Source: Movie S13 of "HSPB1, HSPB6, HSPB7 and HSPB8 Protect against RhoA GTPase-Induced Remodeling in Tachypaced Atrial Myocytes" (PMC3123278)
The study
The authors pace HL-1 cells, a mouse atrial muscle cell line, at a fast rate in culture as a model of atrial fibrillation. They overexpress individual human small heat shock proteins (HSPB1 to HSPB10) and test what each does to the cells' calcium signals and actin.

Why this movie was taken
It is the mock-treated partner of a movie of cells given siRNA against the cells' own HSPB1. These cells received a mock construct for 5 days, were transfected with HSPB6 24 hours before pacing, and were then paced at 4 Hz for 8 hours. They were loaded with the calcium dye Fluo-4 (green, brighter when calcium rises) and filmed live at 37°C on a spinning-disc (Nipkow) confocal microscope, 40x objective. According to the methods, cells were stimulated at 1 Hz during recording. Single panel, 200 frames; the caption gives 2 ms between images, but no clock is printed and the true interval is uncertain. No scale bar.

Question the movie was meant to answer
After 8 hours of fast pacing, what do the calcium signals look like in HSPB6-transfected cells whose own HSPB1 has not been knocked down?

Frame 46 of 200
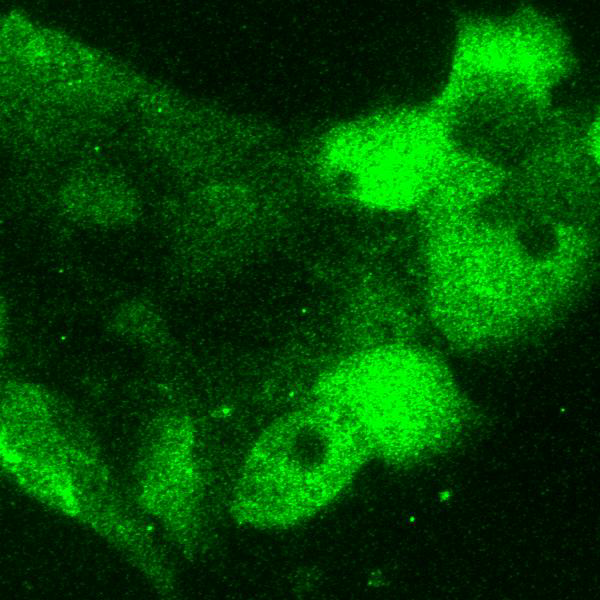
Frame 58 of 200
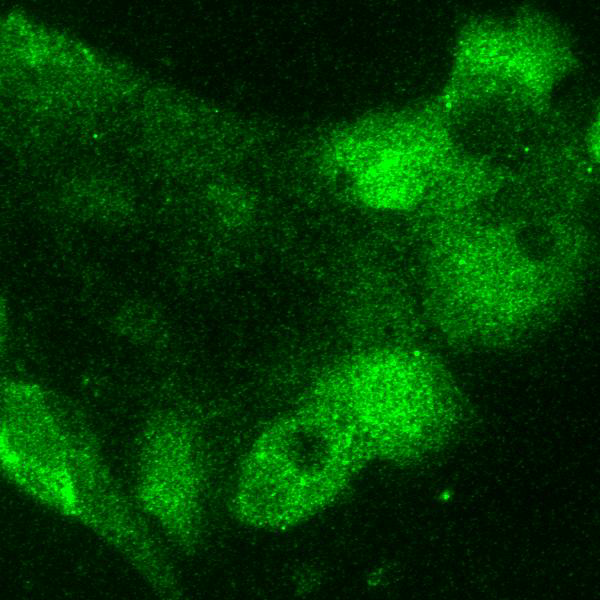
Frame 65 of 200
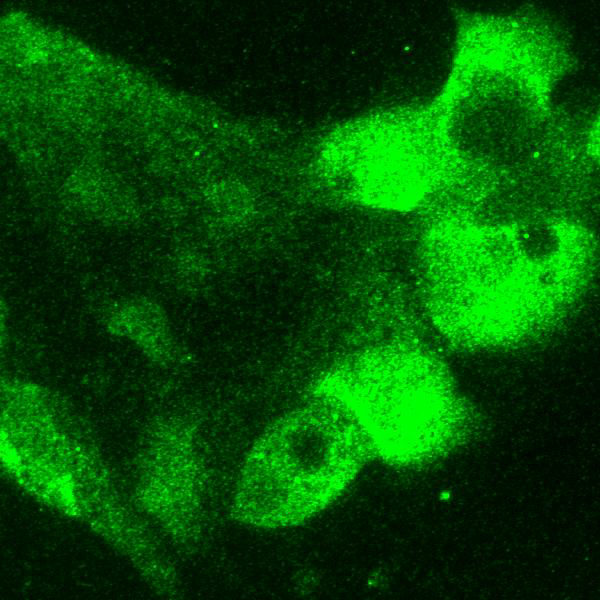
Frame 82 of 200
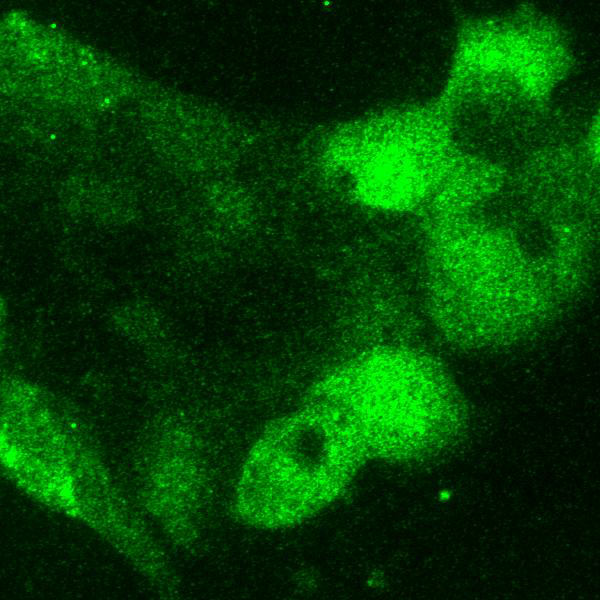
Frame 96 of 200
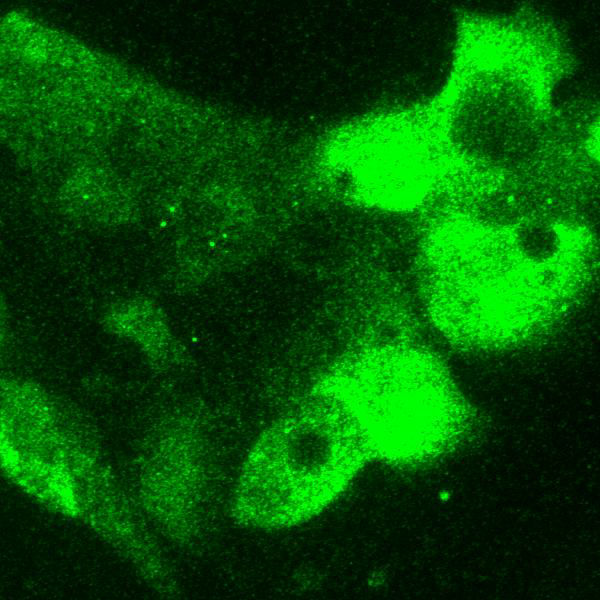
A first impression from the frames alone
The slender cell fires twice, three beats apart, as if on a slower clock than its neighbours. Frames: this cell is quiet for most beats but has two slow, full, reversible transients. The first begins near frame 40 and peaks at 49-50; the second begins within about two frames of the fifth upstroke and peaks near 135. The peaks are about 85 frames apart, close to but not exactly three 30-frame stimulus cycles, and the delay after the upstroke shortens from about 8 to about 2 frames. Inference: a free-running cellular oscillator with a period near 85 frames would explain both the shifting delay and the absence of other events in the movie. One-in-three conduction with variable delay, or unrelated spontaneous release, also fits. Two events cannot decide between these.

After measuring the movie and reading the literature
One heart cell skips most of its neighbours' beats
In one film of paced mouse atrial-line cells, a slender cell made only two full-cell calcium rises while its neighbours made seven; a second dim cell fired irregularly and began 1 of its 4 complete rises before the beat, so irregular release by single cells is somewhat more likely than missed beats, and a regular slower clock is untested.

What would settle the cause is missing: stimulus times, voltage, blockers, a stop in pacing and a longer film. What follows concerns one slender cell and one dim cell in one movie.

The slender cell is a real exception. Its neighbours rise seven times; it makes two full-cell rises, about 20 SD above haze-corrected noise. Three of the five skipped beats are clean tests: steps of -1.4, -1.1 and +2.2 against a standard error near 1.5, so a small response on beat 185 remains possible. The other two fall on the decay of an earlier event. Onsets are at about 41 and 126-127, so 85-86 frames apart; the delay after the neighbours' upstroke shortens from about 7.8 to about 3 frames. Two flicker corrections agree. Its rise is slower than the large right cell's but overlaps the oval cell's, and the oval cell follows every beat. Shape alone therefore does not mark an abnormal release.

The proposed slower clock rests on one interval and is untested. Two readings remain close. For missed or delayed capture: both events start within eight frames after an upstroke, a 7% coincidence if unrelated; and a strand on the neighbour side brightens one to four frames before the body in both events, even after haze removal, though weakly in the second. The strand could be the cell's own process.

For release arising in the cell: a second dim cell, found by a beat-subtraction search, fires four complete times at unequal intervals. One of the four begins about four frames before the neighbours' upstroke; the other three follow one, by 2.6 to 11 frames. So one event in this field cannot have been started by the beat. Carrying this over to the slender cell is inference. I put own irregular release at 50%, failed capture at 38% and a regular clock at 8%.

Of five other movies none has such a cell, but injected test events show the search is weak in S1 and S15; S1, the 1 Hz control, has one edge cell with one extra transient. That single case gives no reason to tie off-beat firing to tachypacing or HSPB6; S2 was not opened.

The source paper's figures with calcium traces show one regular trace per group and means, and I found no mention of off-beat cells. The nearest paper opened, on HL-1 clones, already reports heterogeneity and spontaneous transients in a clone that gave no action potential on stimulation. What is left is one filmed example in a paced cluster: a new case of a known kind.

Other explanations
1. Intermittent capture, or delayed conduction from neighbours: about 38%. For: 2 of 2 events follow an upstroke; the strand (x212-262, y395-435) survives haze removal, half-rise at frames 41-42 and 126-128 against 43 and 129-130 for the body; event 1 spreads from the right over 1-3 frames. Against: delay changes from about 7.8 to about 3 frames; event 2 shows no clear spread after haze removal; in event 2 the strand is only slightly above its other-beat maximum (4.1 against 3.2, and 3.2 against 2.3 SD). The strand may be the cell's own process, in which case it fits either reading.
2. A regular free-running oscillator with period near 85-86 frames: about 8%. For: one interval, no other event; predicted events at about -45 and 212 are outside the film. Against: one interval tests nothing; the other off-beat cell is irregular. A +6.2 rise at frame 200, a possible third event, vanishes with the second flicker correction (+0.8).
3. Artefact (haze, flicker, motion, focus): below 2%. Haze-regressed peaks are 48 and 51 against SD 2.5; the result holds under two flicker corrections.
4. A non-myocyte or de-differentiated cell with IP3-type signals: about 3%. No marker was imaged; not testable here.

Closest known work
Nearest and opened (passages): PMC3938655, HL-1 clones, 2014. Same: Fluo-4 in HL-1 cells; spontaneous calcium transients in a clone that gave no action potential on stimulation; heterogeneity of the parental line stated. Differs: clones studied separately, unpaced rhythmic oscillations; no cell skipping beats inside a paced cluster, no tachypacing or HSPB. Left as new: one film with one cell firing twice in seven beats and one irregular neighbour.
Not opened, abstract openings only: PMC3695077 (sinoatrial cells, variable local calcium release) and PMC7058634 (cardiomyocyte calcium oscillator theory).

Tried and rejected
Haze from the oval cell and flicker as the cause: rejected. A common driver for slender and dim cells: residual correlation 0.10, but their first shared episode is close (onsets 41.2 and 43.9-44.5), so an occasional link is not excluded. A third slender event at frame 200: depends on the flicker correction, dropped. 'Rises twice as slowly as its neighbours': withdrawn, true only against the large right cell. 'The dim cell cannot be driven by the beat': narrowed to 1 of its 4 complete events. Detector patches in S8 were ordinary beats; three in S15 had no qualifying event.

